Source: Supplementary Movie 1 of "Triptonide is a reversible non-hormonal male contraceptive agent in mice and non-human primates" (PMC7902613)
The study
The authors give triptonide, a compound purified from the Chinese herb Tripterygium wilfordii, by mouth once a day to adult male mice and cynomolgus monkeys. They then examine sperm shape, sperm movement, sperm counts, testis histology and fertility, and look for proteins that bind the compound.

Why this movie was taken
It is the untreated reference for the mouse experiments. It shows sperm collected from the epididymis of adult C57BL/6J males that received only vehicle (4% DMSO in PBS, a single daily oral gavage) for 4 weeks; no triptonide was given. A companion movie shows sperm from males given the compound for the same time. The image is a single greyscale panel of sperm in fluid, with no fluorescent marker or colour code. No clock, scale bar or label is visible in the supplied frames, and the frame interval, playback speed and magnification are not stated for this movie.

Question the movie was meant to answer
What do epididymal sperm from vehicle-treated male mice look like, and how, if at all, do they move?

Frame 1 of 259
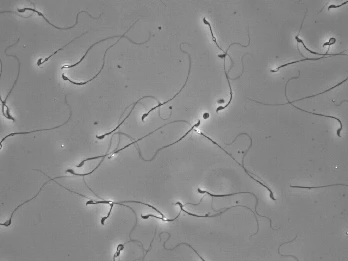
These are mature mouse sperm released from the epididymis of vehicle-treated males, each built to carry condensed paternal DNA to an egg. The head holds the nucleus beneath an acrosome and ends in the apical hook typical of mouse. Behind it, the thicker, darker midpiece carries the mitochondrial sheath around the axoneme, and the long principal piece, stiffened by outer dense fibres and a fibrous sheath, thins toward the tip. From other work, axonemal dynein powered by ATP slides the microtubule doublets, and this sliding becomes bending waves; sperm gain the capacity to swim during epididymal transit and beat once diluted into medium. The experiment asks whether this shape and movement survive triptonide, so these cells set the reference.

Most sperm here look intact: hooked heads join continuous, extended flagella, with the midpiece distinct in phase contrast. Tails are caught in varied arcs and S-curves, consistent with different beat phases, but one frame cannot separate beating from passively bent tails. Several carry a small swelling, mostly near the far end of the midpiece. This is probably a cytoplasmic droplet, which in other work persists on about 60–70% of mouse epididymal sperm (PMC3796460), so it need not mean damage. A few cells depart from the normal form: two have a tight loop near the head, one is sharply angled at the far end of its midpiece, and one flagellum starts at a thick end with no head attached. Where tails cross, sperm probably just overlap.

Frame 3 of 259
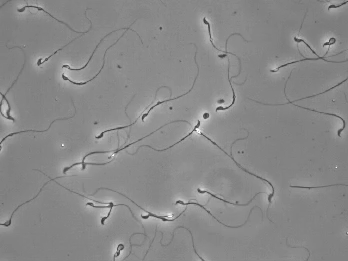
Most of these vehicle-treated sperm are actively beating, which settles the question left open by the first frame. Their flagella reshape while nearby particles stay put, so fluid flow is not simply dragging them. In the central sperm beside the round particle, a deep principal-piece bend travels steadily toward the tip. This is the expected result of dynein-driven doublet sliding being switched along the axoneme. Bending also reaches the stiffer midpiece: one lower-centre sperm reverses its proximal curve, and another at left turns its head sharply as the midpiece flexes.

Beating has barely become travel yet. Most heads stay in place, with about half a head length of advance in one left-hand cell and in the bright-headed lower-centre cell. Some heads are probably stuck to the glass, though the interval may simply be too short. About a third of the sperm show no clear beat, including the two looped cells, the sharply angled one, the lower-left sperm and the neighbour against which the bright-headed cell lies; they may be dead, damaged or quiescent.

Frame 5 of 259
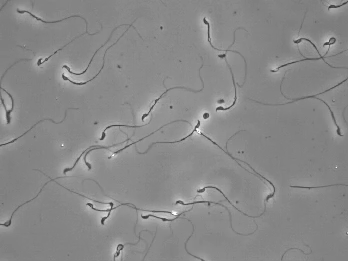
The flagella keep generating bends and sending them tipward, so the beat is a sustained wave. In the central sperm beside the round particle, the first deep bend has run out toward the tip, and a second bend, shallow at the previous frame, has followed it down the principal piece and sharpened while the tail behind it straightens. Elsewhere the cycle is starting: the left-centre sperm forms a strong midpiece curve that swings its head around, and the lower-centre sperm arches a previously straight midpiece while its close neighbour flattens its own. These neighbours are out of phase, as expected if each axoneme is its own oscillator.

Thrust still produces little travel. Several vigorous beaters, including the right-hand sperm unfolding its hooked proximal tail, pivot about a nearly fixed head, which strengthens the case for adhesion to the glass. The bright-headed lower-centre sperm does advance by roughly half a head length, and another head slips out of view at the left edge. The looped and lower-left sperm remain still, so their inactivity is more than a beat pause at this timescale.

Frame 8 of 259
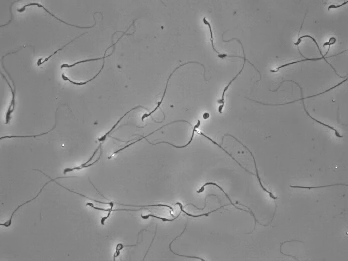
The beat has gone through its reverse stroke in several cells, showing that these axonemes make alternating bends rather than simply relaxing. The sperm just above the round particle straightens a strongly curved midpiece, turning its head by about a quarter turn. The lower-centre sperm that had just flattened its midpiece now bends it into a trough, while its close neighbour still holds its arch, and one cell of the upper-left pair loses its proximal curve. Probably dynein activity is switching between opposing sets of doublets. In the central sperm, a new bend deepens near the midpiece as the earlier one runs on toward the tip, so successive waves follow one another.

Force still turns heads more than it moves cells. One left-centre sperm swings its head onto its neighbour's midpiece, probably a chance contact. The bright-headed sperm bends its midpiece into a hook that turns its head back, and it gains no further ground during this stroke, so head swing could account for part of its earlier advance. The upper-left partner's midpiece holds its curve, so it may belong with the inactive minority.

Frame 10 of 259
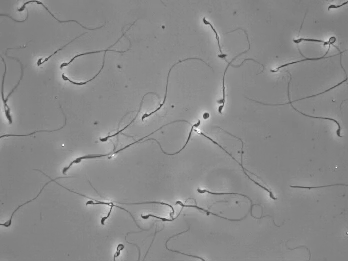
The flagella are alternating strokes around heads that stay put, so dynein's force is going mainly into bending and turning. The lower-centre arched sperm flattens its midpiece while curvature appears farther down the principal piece, consistent with the bend passing tipward. The upper-right hooked sperm also opens its midpiece to nearly straight. The sperm at the right edge does the opposite, curving a fairly straight midpiece and tipping its head down. None of the three gains clear ground, which fits tethered heads, though direct attachment is not visible.

In the close left-centre pair, two separated proximal tails converge until they lie almost as one. Probably each head-to-midpiece contact plus fluid coupling draws them together, but chance phase overlap could look the same. The left-edge pair spreads its tails while its heads stay together, so close heads need not mean a locked beat.

The lower cell of the upper-left pair still holds its curve as its partner bends, strengthening the case that it is inactive.

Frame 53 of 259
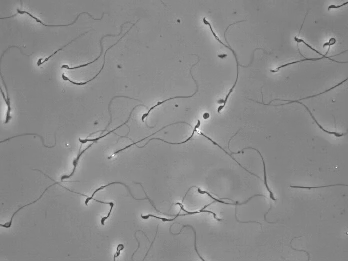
At least one sperm now turns its beat into forward travel, so the earlier picture of thrust without progress was partly a matter of too short an interval. The lower-centre sperm whose hooked head lay against a neighbour's midpiece has swum head-first about five head lengths, trailing its tail. Loose particles drifted much less, so it is propelling itself. The left-centre sperm above the close pair advanced about two head lengths against that drift, then stalled with its head near the pair's tails, perhaps obstructed or sticking.

Most other beaters still bend vigorously around fixed heads after many cycles, which strengthens the case for tethering to the glass. Sustained beating implies continuing ATP supply to dynein.

The inactive minority is unchanged: the looped cells, the lower-left sperm, the lower upper-left partner and the sperm with a sharply angled midpiece keep their shapes. Quiescence of many beats probably reflects damage or death, although reversible arrest cannot be excluded.

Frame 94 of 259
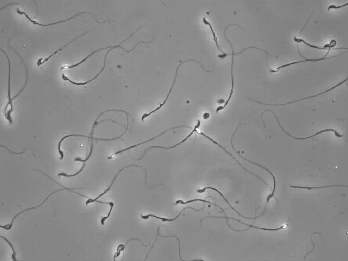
The motile fraction keeps swimming as well as beating. The lower-centre swimmer has pushed on head-first by roughly eight more head lengths, well clear of the neighbour it once touched. As it goes, its head alternates between a dark, hooked profile and a narrow, bright one. The flat, hooked mouse head is probably turning face-on then edge-on as the cell rolls about its long axis, though tilting out of focus could contribute. In other work, rolling helps an asymmetric beat yield a straighter path.

The left-centre sperm I described as stalled has since moved past the close pair by two or three head lengths, so its stop was temporary. Another sperm has entered at the lower-left corner.

Most other beaters still bend vigorously around fixed heads, so their limit is probably attachment rather than failing motors. The looped and sharply angled cells remain inactive. The lower-left sperm's tail has shifted slightly, from either passive displacement or weak residual bending.

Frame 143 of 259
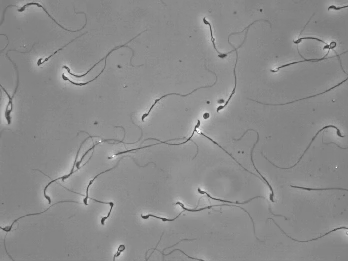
The sperm are still beating well into the movie, and the motile minority keeps turning that beat into travel. The lower-centre swimmer has moved on about seven head lengths to the right edge. Free particles near it drifted roughly two head lengths the same way, so flow supplied only part of this. The left-centre swimmer pushed about five head lengths across and slightly against that drift, so its own thrust moved it. The sperm that entered at the lower-left corner has swum head-first across it and carried its head past the lower edge; only its beating tail still trails into view.

The close left-centre pair stays near where it was, and the two cells share a beat period of about nine frames. They are not in step: the lower midpiece curls first and the upper one follows about a third of a beat later. A lag repeated over successive beats would fit weak coupling through head-to-midpiece contact or fluid, but similar beat rates alone could hold it for this long.

Other vigorous beaters still pivot on fixed heads. The looped, sharply angled and lower upper-left cells remain inert. The lower-left sperm's tail has again shifted while keeping its shape, which favours passive displacement over weak bending.

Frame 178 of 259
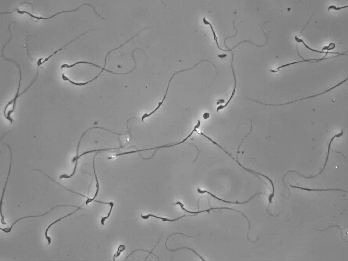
The vehicle-treated sperm keep swimming by their own thrust. The left-centre swimmer has travelled about four to five head lengths, straight across the drift that carries free specks some one to three head lengths sideways, so flow cannot explain its path. The lower-centre swimmer's head has left at the right edge and only its distal tail remains; drift helped, but its tail tip outran the specks. Another sperm has come in at the left edge, head beside the lower-left sperm, its midpiece flexing to and fro.

The close left-centre pair has changed its timing. Both cells keep a beat of about nine frames, but the upper midpiece now curls about half a beat after the lower one, so they run nearly parallel for part of a beat, then their tails spread apart and cross. A lag that slips from about a third to a half of a beat means they are at most loosely coupled.

Other beaters still complete full strokes around fixed heads, so the axonemes show no obvious loss of power. The looped, sharply angled and lower upper-left cells remain inert, making a brief pause increasingly unlikely.

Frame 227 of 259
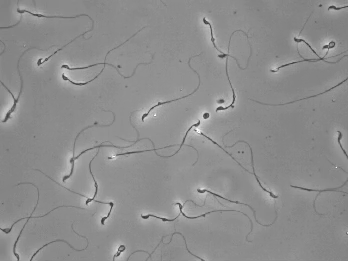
These sperm still beat and swim late in the movie, so vehicle-treated cells show no visible fading of motor output over this stretch. The left-centre swimmer has carried its head past the lower edge, leaving only its tail in view. The sperm that came in at the left edge has swum head-first about four head lengths, past the inert lower-left sperm. Both moved across the drift of free specks, so their own thrust did it. The lower-centre swimmer has now left completely.

Tethered cells continue full, reversing strokes: the right-edge sperm sweeps its midpiece from one side of its fixed head to the other. In the upper-left pair, one flagellum curves alongside its rigid partner and straightens again, so closeness alone does not drive the partner to beat.

Two straight-tailed sperm with bright, probably edge-on heads near the central sperm also hold their shape through a beat. They probably belong with the inactive minority, alongside the looped and sharply angled cells.

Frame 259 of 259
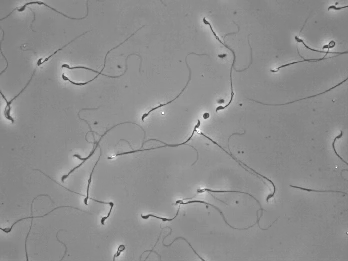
The sperm end the movie still beating, with no visible loss of stroke amplitude. In the left-centre pair, the upper cell bends and then straightens its midpiece before the lower one curls its own into a hook and straightens in turn, so the two remain about half a beat apart. The upper head meets and leaves the lower midpiece within that beat, so any coupling is probably intermittent rather than a fixed attachment. The left-edge pair bows its midpieces apart and brings them together while the heads remain close, probably stuck to each other or the glass.

The last two swimmers pass out at the lower edge, both leaving only their tails in view, while most specks barely move. The looped, angled, straight-tailed and lower upper-left cells stay inert, most likely dead or damaged.

Vehicle-treated males thus provide mostly intact, hook-headed sperm, roughly two-thirds of them with working axonemes, though tethering limits travel and about a third never beat. This movie alone tests neither fertilizing ability nor triptonide's effect.

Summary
Mouse sperm swim when axonemal dynein, powered by ATP, slides microtubule doublets and bends the flagellum. Here most vehicle-treated sperm had hooked heads and continuous tails (frame 1). By frames 3–10, bends were seen to form near the midpiece, reverse direction and run tipward. The left-edge pair repeats its strokes around nearly fixed heads about every nine frames from frame 1 to 259. Large strokes recur about every 8–12 frames in most other tethered cells, and about every 15 in a few, so each cell keeps its own rate. Stroke depth did not visibly fade.

Thrust became travel in a few cells. The lower-centre swimmer moved about five head lengths by frame 53, then continued to the right edge by 143, helped by drift. The left-centre swimmer crossed the drift and left after frame 178, and other swimmers entered and left. Most other beaters stayed anchored by the head, probably stuck to the glass. About a third of the roughly 30 sperm, including looped and sharply angled cells, never beat and were probably dead or damaged. Real beat frequency and speed cannot be given without a clock or scale.

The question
Epididymal sperm from vehicle-treated males mostly have the normal mouse form: hooked head, distinct midpiece and long, extended flagellum (frame 1). About two-thirds visibly beat with alternating, tipward-travelling bends (frames 3–10), and beating persists to frame 259. Several swim head-first, shown by frames 53, 94, 143 and 178 against slower or differently directed particle drift.

The movie answers clearly what they look like and that they move. It answers only partly how well: head tethering hides free-swimming performance, one field may not represent the males, and fast swimmers leave view. Fine axonemal structure, sperm counts and fertilizing ability are not tested, nor is triptonide's effect.

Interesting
1. Two tethered beaters slowly swing around their heads in the same sense, counter-clockwise as viewed. The right-edge sperm turns steadily by about 140° over the movie; one lower-left-centre cell turns by roughly a quarter turn. Other tethered beaters hold their direction or, like the sperm above the round particle, turn the other way. In other work, tethered mouse sperm often spin around their attachment (PMC4354980), and tethered human sperm revolve because the beat is asymmetric (PMC5680276). The turning is clear; the cause here is uncertain. Test: trace curvature of many tethered cells, with and without flow.

2. Some inert flagella turn without beating. A straight-tailed sperm near the centre swings about 20° clockwise, mostly between frames 60 and 150, while drift is carrying the free specks; the headless flagellum turns about 13° and the lower-left sperm also turns clockwise. They keep their shape, which favours passive turning by flow or neighbours' stirring over weak motility. Other inert cells, such as the lower upper-left one, do not turn, so they are probably stuck along their length. Test: viability dye plus flow tracking.

3. Several sperm with a swelling near the far end of the midpiece, probably a cytoplasmic droplet, beat throughout, including one at the centre, so the swelling does not prevent beating. In other work such droplets are on most mouse epididymal sperm (PMC3796460). Moderate confidence. Test: stain droplets and compare beat and free-swimming speed with droplet-free cells.

